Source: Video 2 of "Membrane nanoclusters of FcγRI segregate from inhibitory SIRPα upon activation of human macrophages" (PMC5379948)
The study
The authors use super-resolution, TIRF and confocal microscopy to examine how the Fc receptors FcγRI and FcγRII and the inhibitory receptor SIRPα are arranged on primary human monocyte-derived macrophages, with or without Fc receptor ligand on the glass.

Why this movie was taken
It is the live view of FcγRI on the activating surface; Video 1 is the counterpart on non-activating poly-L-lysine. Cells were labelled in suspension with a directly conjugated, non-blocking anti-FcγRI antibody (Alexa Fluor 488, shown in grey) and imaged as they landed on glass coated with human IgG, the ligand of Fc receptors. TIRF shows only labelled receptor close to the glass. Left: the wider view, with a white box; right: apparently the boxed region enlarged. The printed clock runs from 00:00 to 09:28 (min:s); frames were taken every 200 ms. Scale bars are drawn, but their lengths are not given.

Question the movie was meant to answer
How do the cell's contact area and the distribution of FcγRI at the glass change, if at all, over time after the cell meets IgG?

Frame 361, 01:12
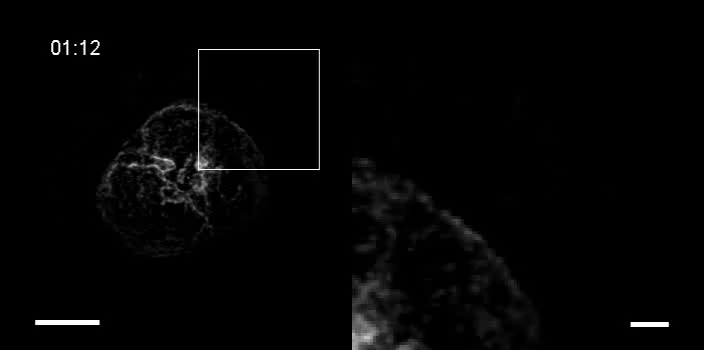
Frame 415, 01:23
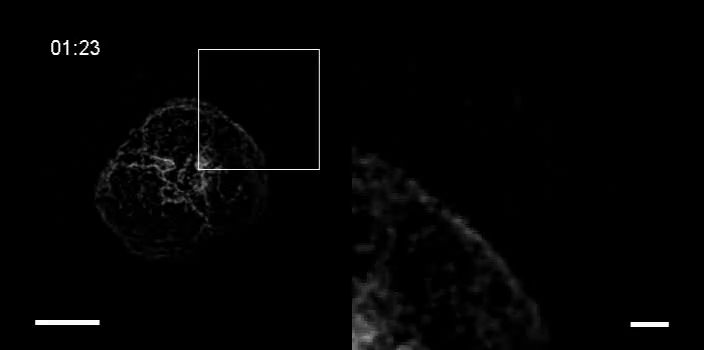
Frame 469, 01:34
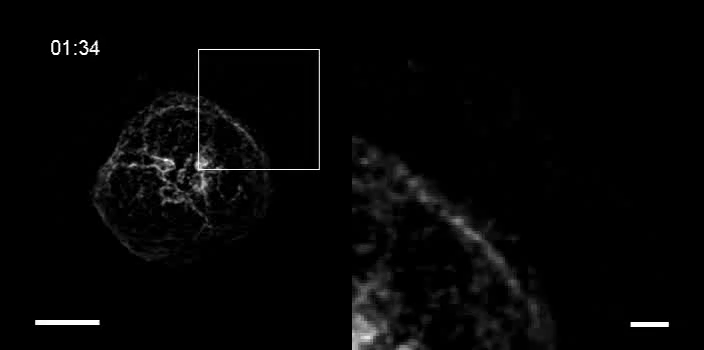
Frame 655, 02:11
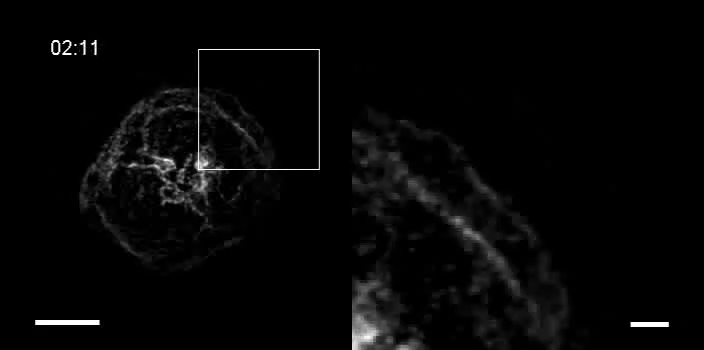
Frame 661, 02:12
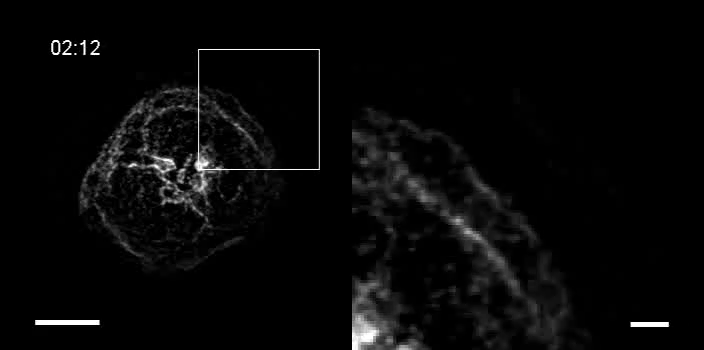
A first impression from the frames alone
The rims look nearly equally spaced although the waits between them lengthen. Seen: by eye, near the middle of the boxed margin, the gap between rims one and two is close to the gap between rims two and three, each somewhat longer than the scale bar of the enlarged view. The rims appear at about 01:00, 01:53 and 03:09-03:24, so the second wait is longer. Inference: if the step size is fixed and the interval is not, the pauses may be set by a length (reach of a lamella, distance to the last anchor, membrane released per step) rather than by a clock. Only two intervals in one sector support this.

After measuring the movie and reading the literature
Receptor rings come slower at uneven, similar gaps
In one filmed macrophage spreading on antibody-coated glass, stationary receptor rings about 2 to 3 micrometres apart were laid down at lengthening waits as the cell edge slowed; this argues against a steady clock, but the gaps are too uneven, and one cell too few, to show that the cell measures a fixed step.

This rests on one live cell. More live IgG cells and changes of ligand density, membrane tension or temperature are needed to separate a length rule from a clock, and cannot be had here.

On IgG-coated glass the macrophage leaves bright, stationary rims of Fc receptor as it spreads. The first reader saw nearly equal gaps between the first three rims although the second wait was longer, and suggested that a length, not a clock, sets the pauses.

The longer wait is real in this cell. After removing display gain jumps, rims appear at medians of 67, 117 and 216 s. The third onset is soft because a gain jump falls nearby, but timing rims 2 and 3 against rim 1 keeps the second wait longer on 10 of 10 rays, about 50 and 104 s. Around the cell, using one ray per 30-degree sector, the last wait exceeds the first in 10/11, 8/11, 11/11, 9/10, 7/8 and 9/9 sectors for six sampling choices.

Equal spacing holds only locally. The gaps average 2.26 and 2.92 um and their ratio runs from 0.78 to 2.21. A fainter rim between the second and third blurs the count at 25-45 degrees. Over the cell spacing has CV 0.41-0.43 but no consistent trend with time.

The edge slows continuously (11.2 um at 60 s, 16.2 at 200 s, 17.7 at 400 s), which is enough to lengthen waits if mean spacing stays similar. A constant clock predicts shrinking gaps and is disfavoured. Random placement predicts more uneven gaps than seen, CV 0.50 against 0.41. A precise step predicts more even gaps. A looser step, with jitter and missed or extra rims, reproduces the scatter, so I withdraw my earlier dismissal of it; those rates were assumed. Edge dwell is modestly longer at rims, in 64% of 132 pairs.

A fixed IgG cell has a similar mean gap and scatter; the live poly-lysine cell shows no rings.

The source paper already calls the rings periodically spaced and periodically assembled at the edge. I found no spacing or wait in the passages, figures or supplement pages examined. What remains new is a measurement of one movie. Seen: lengthening waits along a slowing edge with loosely regular gaps. Untested: what sets the gap.

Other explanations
(1) Constant-period clock. Predicts flat waits and shrinking gaps (correlations 0 and -0.55). Observed 0.54-0.68 and about 0. About 0.05. A clock that itself slows is not excluded.
(2) Step set by a length (the reader's idea). For: mean spacing without clear trend; more regular than random; scatter reproduced by 2.3 um steps with 0.3-0.4 um jitter plus missed and extra rims. Against: precise steps (0.15 um jitter, no missed rims) give CV 0.09, and with 20% missed within-ray CV 0.14 against 0.33. The missed/extra rates were chosen, not measured. Loose length rule about 0.25; precise rule below 0.05. It is one mechanism within the best description, not exclusive of it.
(3) Random placement along a slowing edge. Explains lengthening waits; predicts more uneven gaps than seen (0.50 vs 0.41). About 0.1.
(4) Display gain. Overlaps rim 3 onset at about 248-262 s; ratio timing keeps the longer second wait on 10 of 10 rays. About 0.03 as cause.
(5) The third inset rim is largely the stopping edge (16-17 um; final median edge 17.7 um). Plausible; would remove one of the reader's two gaps.

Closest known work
NEAREST OPENED: PMC5379948 (source; passages and figures). Same rings, same edge assembly, already called periodic in space and assembly. Left as new: measured gaps and waits in its Video 2, showing lengthening waits without clear change in mean gap, in one cell.
PMC4789268 (opened, passages): Fc receptor-IgG microclusters form at the advancing macrophage edge on bilayers, then move to the centre; same edge origin, no stationary rings or spacing in passages read.
PMC4167701 (opened, passages): fibroblast lamellipodia cycle by 38 +/- 30 s protrusion (1.3 um) and 28 +/- 21 s retraction (1.2 um), blocked by MLCK inhibition; similar scale, different cell and ligand, myosin-linked.
PMC12111861 (opened, passages): review of circular actin waves in frustrated phagocytosis; no receptor-ring spacing found.
PMC7304309 (opened, passages): review; sequential membrane reservoirs and area limit in frustrated phagocytosis, relevant to slowing.
PMC5219974 and PMC5194617: tried, not available, unread.

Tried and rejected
Raw-brightness timing: rejected because of gain jumps. My first claim that 0.41 scatter rules out steps with modest jitter: withdrawn, since missed and extra rims reproduce it. PLL movie (37 gaps) and speckle-only image (39 gaps): too few true rims to serve as spacing controls. V3: mean gap 2.26 um, CV 0.43, 317 gaps on overlapping rays, fixed cell; supports similar mean and scatter only. The first random null did not match mean spacing (2.22 vs 2.65 um); replaced by one with end rims kept. Random-time null unused because its gaps can shrink below detection. Any myosin claim for the spacing: dropped, not measured here. Link of spacing to local speed: not established.

